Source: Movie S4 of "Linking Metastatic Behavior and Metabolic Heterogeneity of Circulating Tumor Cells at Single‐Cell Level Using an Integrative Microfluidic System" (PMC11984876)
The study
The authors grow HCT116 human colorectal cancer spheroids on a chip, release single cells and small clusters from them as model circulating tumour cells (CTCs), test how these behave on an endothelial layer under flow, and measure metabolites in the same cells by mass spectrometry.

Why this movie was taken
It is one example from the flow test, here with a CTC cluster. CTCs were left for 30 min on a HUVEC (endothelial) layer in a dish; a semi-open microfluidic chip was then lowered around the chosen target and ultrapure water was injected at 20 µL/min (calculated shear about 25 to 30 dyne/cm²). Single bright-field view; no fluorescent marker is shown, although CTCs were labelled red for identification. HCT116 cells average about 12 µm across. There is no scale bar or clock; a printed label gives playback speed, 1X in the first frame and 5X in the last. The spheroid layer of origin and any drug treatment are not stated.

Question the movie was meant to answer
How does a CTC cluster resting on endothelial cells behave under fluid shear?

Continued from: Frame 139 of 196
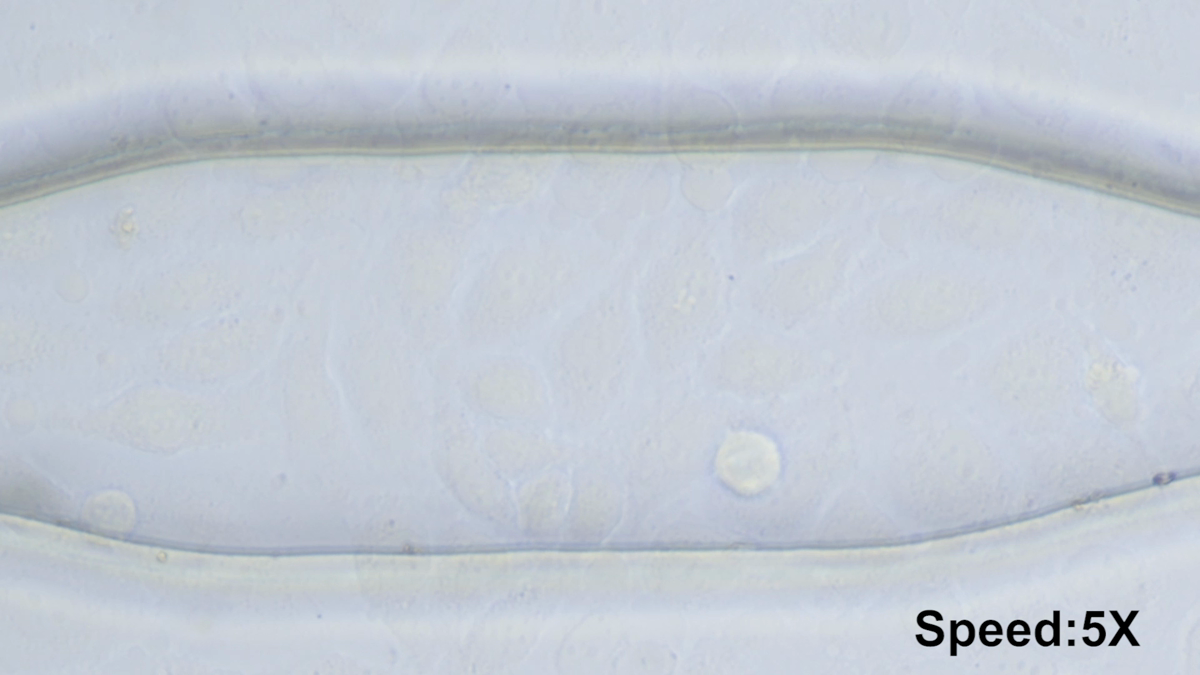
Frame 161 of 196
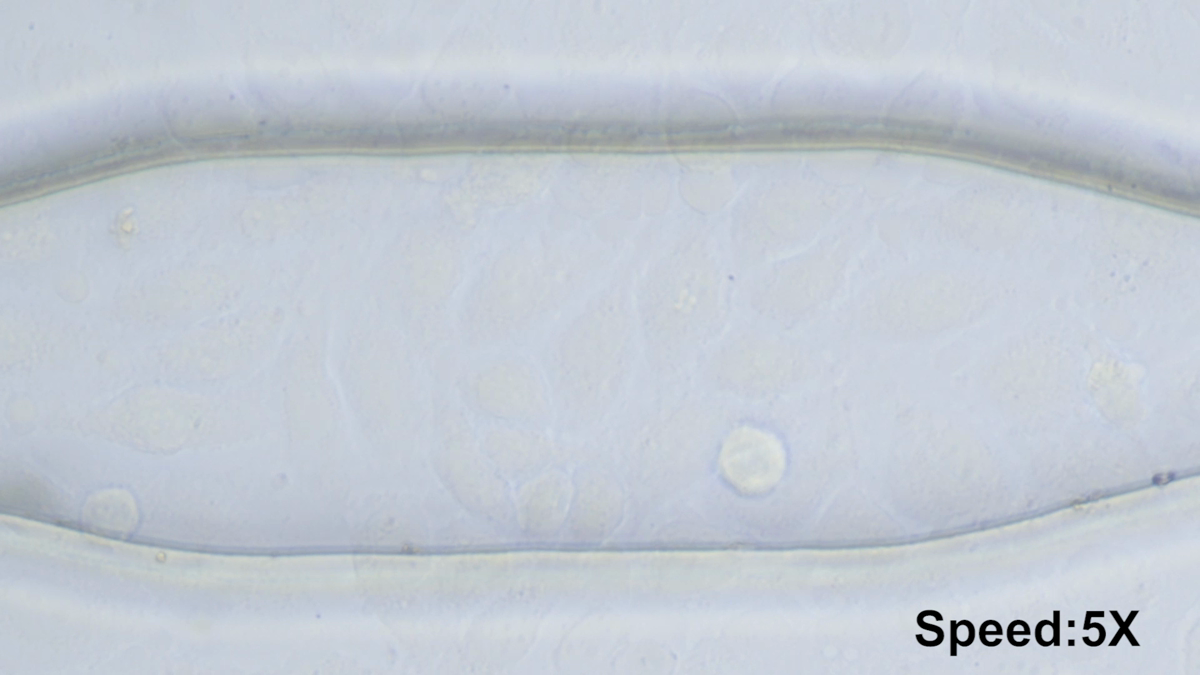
The tumour cell remains bound to the endothelium but yields a little faster. Its whole outline shifts by almost a tenth of its width toward the spindle-shaped cell while the HUVECs stay put, and it widens by about another 4%. Creep on stretching or slowly exchanging bonds, plus continued water uptake, would explain this. Swelling could itself promote creep by raising the drag on the cell and weakening its contact. It does not obviously roll or spread, and its interior becomes more even without bursting.

The endothelium continues to deteriorate unevenly. Of the paired cells by the lower wall, one now shows a smooth, rounded outline beside its neighbour's, probably a swollen nucleus or bleb. Granular material near the upper wall becomes more conspicuous. The spindle-shaped cell's body fades and loses definition, while the bulge on its flank grows. Water entry with membrane damage fits these changes, though small focus fluctuations contribute. HUVEC margins mostly persist, so the cell's support has not peeled away.

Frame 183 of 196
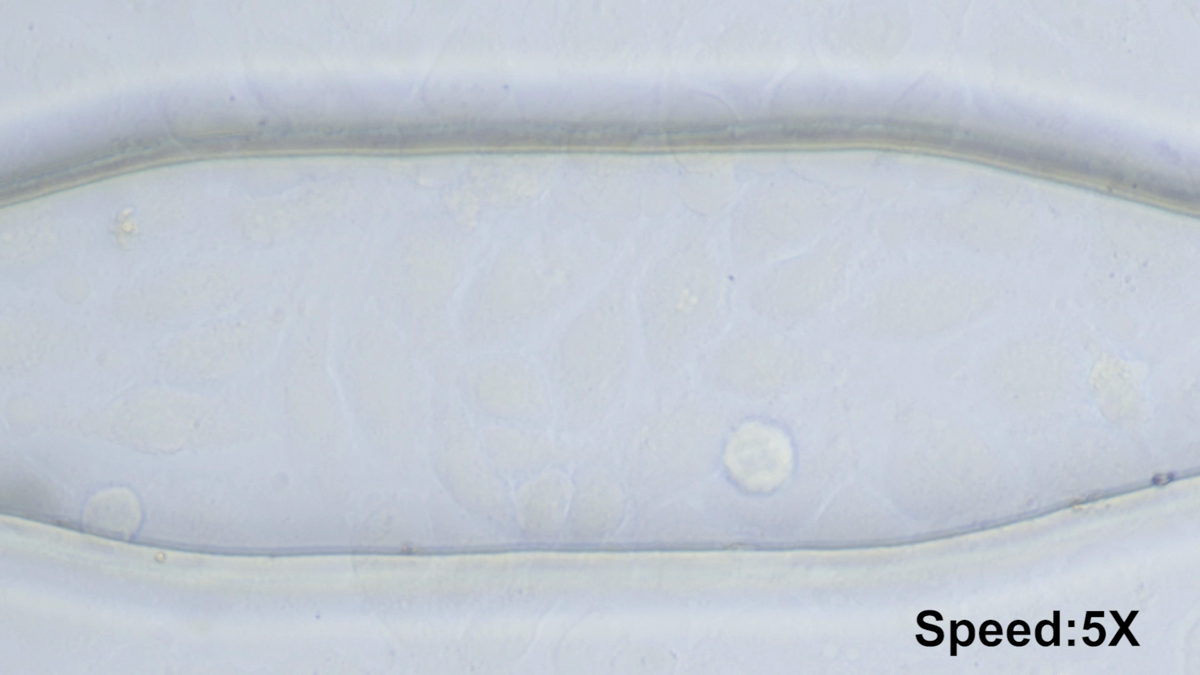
The tumour cell stays bound but keeps creeping toward the spindle-shaped cell, moving by a little over a tenth of its width, its largest step since it settled. A thin, pale strand now stretches from its trailing margin back to the endothelium and lengthens as the cell moves away. It may be a membrane tether or retraction fibre, or a HUVEC margin being pulled along. Either suggests that old contacts persist behind the cell while its body yields to steady drag. This is far from free rolling: a rolling cell in a companion movie covers distance tens of times faster. The tumour cell also widens by about 3%, consistent with slow water uptake, and its intact, textured interior argues against lysis.

The HUVECs continue to lose a little contrast: the large oval nuclei near the tumour cell flatten further, and the rounded body at the upper wall is fainter but keeps a continuous, broad rim, so it has not visibly collapsed. Granular material near that wall persists. Many endothelial margins remain, with no visible peeling beneath the tumour cell.

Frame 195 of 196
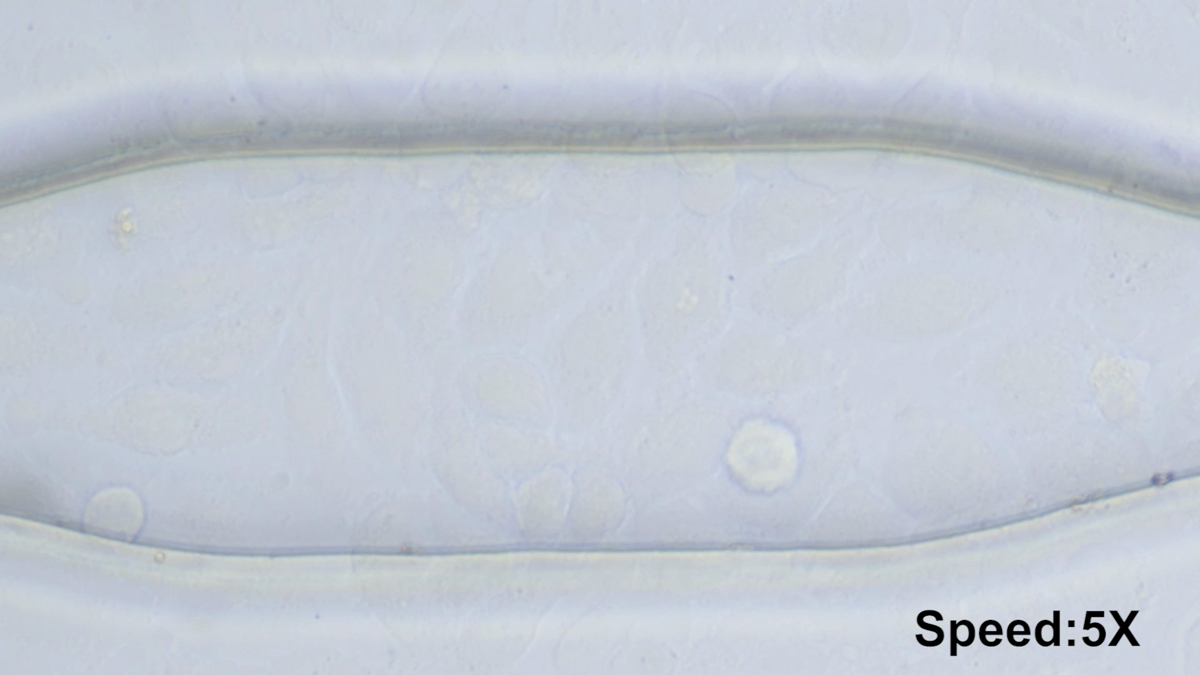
The tumour cell ends the movie still bound to the endothelium and still creeping toward the spindle-shaped cell. It covers about a twentieth of its width, but in only about half as many frames as the previous step, so its pace has hardly slowed. The strand at its trailing margin is longer and straighter, as if a remaining contact were under tension. It also widens by about another 2%, so water uptake is still under way. Its outline is slightly angular and its interior more even, but it neither bursts nor spreads. Its bonds therefore still resist the drag, assuming flow continues, without fully balancing it.

The HUVECs stay pale and low in contrast but do not deteriorate abruptly. Their margins persist around the tumour cell, without visible peeling. The granular patch by the upper wall stands out a little more, a slow trend that could reflect cell damage or a small change in focus.

Overall, this cluster did not stay or roll as a unit: cell–cell contact failed first, while one member's anchorage outlasted it. Which receptors hold that cell, and whether it grips endothelial membrane or exposed matrix, remain unresolved.

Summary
A CTC stays on endothelium when its adhesive bonds balance fluid drag, while neighbouring tumour cells depend on both endothelial and cell–cell bonds. No clock is shown, so times are frame numbers. At frame 23 (1X playback), two rounded tumour cells touch on spread HUVECs. One swings outward, dragging its partner the same way, and is lost between frames 38 and 39, probably swept away under flow; its exit was not captured. The partner settles about a quarter of its width from its start and holds still from frame 45 to about 100. It then creeps the same way, toward the spindle-shaped HUVEC, by roughly a third of its width by frame 195, trailing a thin strand, without obvious rolling or spreading.

That cell swells throughout: about 15% in width from frame 45 to 90 and about a further 19% from 95 to 195. The cell at the wall also widens. Water entry from the ultrapure water probably causes this. The HUVECs form round bodies that grow and apparently merge, probably blebs. Most of their loss of internal contrast comes at frames 91–95, where the image refocuses in steps; the later fade is slow and modest. Many margins persist.

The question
This cluster splits: one cell is lost, and the other stays attached and creeps slowly. Frames 23–45 show the contact failing before the remaining cell's anchorage; frames 45–100 show that cell holding, and frames 100–195 show it yielding without release. The movie answers the question partly. The outcome is clear, and the shared direction of the movements suggests flow toward the spindle-shaped HUVEC, but flow onset is not shown, the departure was not captured, and lysis of the lost cell is not fully excluded. Hypotonic stress accompanies shear, so the late creep cannot be assigned to drag alone. Nor can one cluster show typical behaviour, or whether the remaining cell grips endothelial membrane or exposed matrix.

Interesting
First, the anchored tumour cell swells substantially without bursting. Over a third wider, a sphere would hold about two and a half times the volume, suggesting spare membrane. The stably adhering single cell in companion Movie 5 also widens by about a third, so this is not peculiar to this cluster. Confidence is fairly high for swelling, moderate for its size. Compare water with isotonic buffer at matched shear, using volume imaging and a membrane-integrity dye.

Second, swelling and creep may be linked. In other epithelial cells, very dilute medium causes merging blebs and reduces attachment to the substrate, and slow ruptures are often seen in distilled water (PMC7750460). The creep here begins after much of the swelling, and blebs on the HUVECs suggest that the tumour cell may be holding onto injured endothelium. Confidence in injury is moderate, in death or a causal link low. Viability dyes with junction and matrix staining, in water and buffer, would test it.

Third, cluster members may differ in anchorage: the lost cell probably perched on its partner, so position could decide which one stays. Confidence is low from one pair. Side-view or confocal imaging of contact area in many clusters before flow, with E-cadherin, integrin or CD44 blockade, could separate geometry from bond strength.

